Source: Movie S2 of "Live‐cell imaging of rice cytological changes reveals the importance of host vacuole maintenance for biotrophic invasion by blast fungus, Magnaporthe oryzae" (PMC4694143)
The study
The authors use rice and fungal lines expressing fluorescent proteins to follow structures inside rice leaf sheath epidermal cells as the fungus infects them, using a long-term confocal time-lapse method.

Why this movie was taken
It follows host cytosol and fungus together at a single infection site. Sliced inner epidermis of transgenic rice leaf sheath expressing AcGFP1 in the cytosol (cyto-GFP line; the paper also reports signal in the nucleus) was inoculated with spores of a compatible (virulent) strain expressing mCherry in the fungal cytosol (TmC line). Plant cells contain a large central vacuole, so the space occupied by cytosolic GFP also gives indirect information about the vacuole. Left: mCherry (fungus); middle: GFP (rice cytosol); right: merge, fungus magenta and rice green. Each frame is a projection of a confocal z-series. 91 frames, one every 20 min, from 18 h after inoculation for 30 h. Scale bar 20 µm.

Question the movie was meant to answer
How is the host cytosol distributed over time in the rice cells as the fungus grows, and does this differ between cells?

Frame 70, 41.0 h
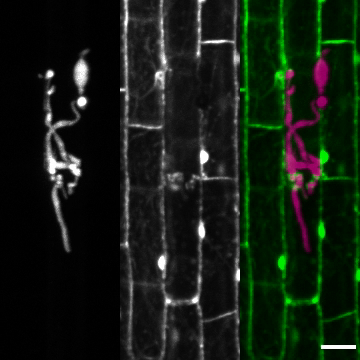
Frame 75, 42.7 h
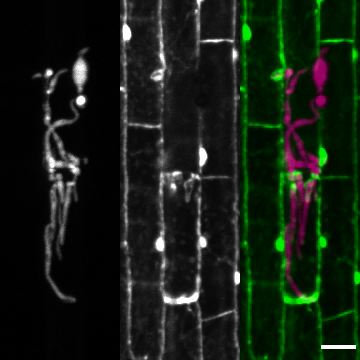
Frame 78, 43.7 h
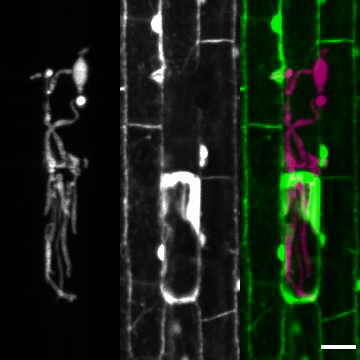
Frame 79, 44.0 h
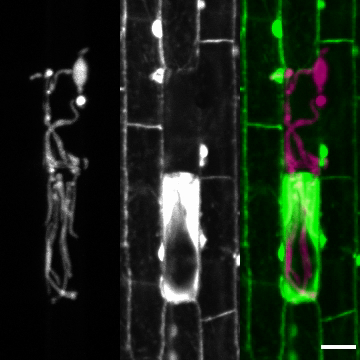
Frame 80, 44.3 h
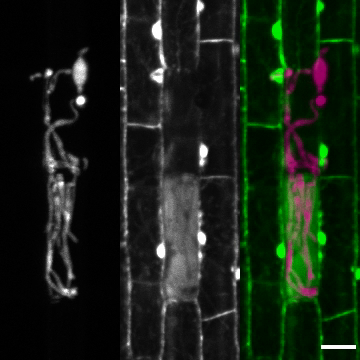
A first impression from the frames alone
The GFP drop at vacuole rupture looks too large for simple mixing with the vacuole that was left. Seen: at 44.0 h bright cytosol occupies about five sixths of the projected cell. At 44.3 h the whole cell is diffuse and far dimmer. Inference: if the projected share reflects volume, diluting that cytosol into the remaining sixth should cost only a small part of the signal. Acid quenching, proteolysis, leakage through the plasma membrane or a change in optical path would then have to cause most of the loss. Signal also persists for more than 3.5 h afterwards, which argues against complete leakage. The main caveat is that a projection can overstate the cytosol share if vacuole lies above or below it, and the bright signal is near display saturation.

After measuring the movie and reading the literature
Dimming at vacuole burst: dilution, then extra loss
When the large vacuole of an invaded rice cell disappears, the first drop in green cytosol signal needs no cause beyond simple mixing, because the flattened picture exaggerates how much of the cell was cytosol, but the signal keeps falling after mixing in all four green-labelled cells we measured, for a reason these movies cannot show.

The central question cannot be settled in the S2 cell: its bright pool is clipped and no depth information is available, and pH and membrane permeability were never measured.

A rice cell's cytosol is a thin film around one huge vacuole. In the second invaded cell of Movie S2 the vacuole shrinks, bright cytosol pools around it, and between 44.0 and 44.3 h the boundary disappears and the cell becomes evenly dim. The first reader thought this too large a drop for mixing with 'the remaining sixth'.

The drop is real (1 of 1 cell) and not a matter of gain or drift. The premise is wrong: 59% of the cell is at or above half display level and 35% at the ceiling. The frames are maximum-intensity projections of the outer half of the cells, so bright area is an upper bound on cytosol volume. The drop is to at most 0.32 of the pool; a cytosol share of about a third would give that by mixing alone.

One cell elsewhere can be balanced, the unsaturated left cell of S3. Its mixed level is 0.19-0.30 of the pool for a pool share of 0.19-0.22, with no loss of mean signal. So no excess in 1 of 1. The S3 upper cell does lose 21% of visible signal at the step, but runs out of the frame.

The reader was partly right for another reason. After the lumen has gone, signal keeps falling in 4 of 4 GFP cells. S2 falls to 0.58 in 20 min and about 0.5 in 40 min, then holds for 3 h. The S3 first-invaded cell reaches 0.60 and the upper cell 0.74 after 1 h, and both continue down; the left cell has one later frame, at 0.45-0.65. The fast fall and plateau is therefore seen in 1 of 3 cells followed. In S4, Pwl2:mCherry loses only about 10%, but that is one cell and a different protein. Acid quenching fits S2 and S4, leakage fits S3, and neither is shown. With 20-min sampling, some of this loss may fall inside the first step.

The paper says the first cell's signal was 'diffused and then attenuated'; Fig. 5A stops one frame before the dimming, and Figs 1, 2, S2 and S6 add no time course. PMC8248803 already reports mixing and membrane permeabilisation at rupture; PMC4802709 reports loss of dye from dying cells. What remains is a small measurement that separates a dilution step from a later loss.

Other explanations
A. Acid quenching of AcGFP1. For: most FPs dim below pH 6, plant vacuoles pH ~3-6 (PMC6508812); fall then plateau in S2; mCherry, recommended there for acidic places, falls only about 10% in S4. Against: no deficit at the step in S3 left cell; 2 of 3 followed GFP cells show slow decay, not a fast fall and plateau; S4 is one cell with a different, larger protein that the fungus may still supply. AcGFP1's own acid response was not found. Main cause of the S2 step about 15%; of the S2 second fall about 40%.
B. Leakage through the plasma membrane. For: PI entry coincides with rupture in first-invaded cells (PMC8248803); slow S3 decay. Against: S2 plateau over 3 h; no lasting rise in the dead neighbour (22.6, 25.7, 20.1, with +3 also elsewhere), though loss into the medium was not measurable. S2 second fall about 35%.
C. Proteolysis. Fits slow decay; the S2 plateau is against. About 10%.
D. Focus, gain, bleaching. Most references stable, one wall -20% at frame 81, too small for a 42% fall. About 5%.
E. Incomplete mixing or exchange with the unimaged inner half. Frame 80-81 pattern similar (r = 0.85), but pattern partly reflects hyphae (r -0.3 to -0.6), so this is weak evidence. About 10%.

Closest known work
Nearest: PMC8248803 (opened, passages): in first-invaded cells secreted GFP surrounds the shrinking vacuole, becomes homogeneous at rupture, and rupture coincides with PI entry; the model states that contents mix and the plasma membrane becomes permeable. Same sequence and a ready cause of loss. Left as new here: an estimate that dilution can cover the step (n = 1 balanced cell) and time courses of GFP after mixing (n = 4 cells). PMC4694143 (opened): the source; qualitative 'diffused and then attenuated'. PMC4802709 (opened, passages): fluorescein bright around the shrunken vacuole, then homogeneous, then absent, with outward diffusion suggested; a small dye, not GFP. PMC6508812 (opened, passages): acid sensitivity of FPs. PMC6032295 (abstract only): most FPs fade in acid compartments. PMC5053420 (opened, passages): no matching result.

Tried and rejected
Unclipped pool brightness from halo outside the cell: failed, differences negative. Lumen volume from circular sections: 14-32% by threshold, rejected because projection hides vacuole. S4 pool balance (81.5 to 79.0): looks conserved, but the pool plateau near 172 may be the colour-map ceiling, so not counted. S3 first cell: whole-cell mean RISES 47.9 to 59.7 at rupture, showing projected sums are not amounts. S3 upper cell: visible net mean FALLS 28.7 to 22.7 at the step (-21%), which goes against pure dilution, but the cell runs out of the frame. S3 left cell earlier thin-film net was 12.6-13.9, then 8.4-9.0 before rupture, so its sum was not steady beforehand. Neither plateau nor fast fall is shared: S3 cells decay slowly. S2 fitted half-life of 9 min rests on two or three points and is not used. S2 first cell shows no bright pool, so it gives no test.

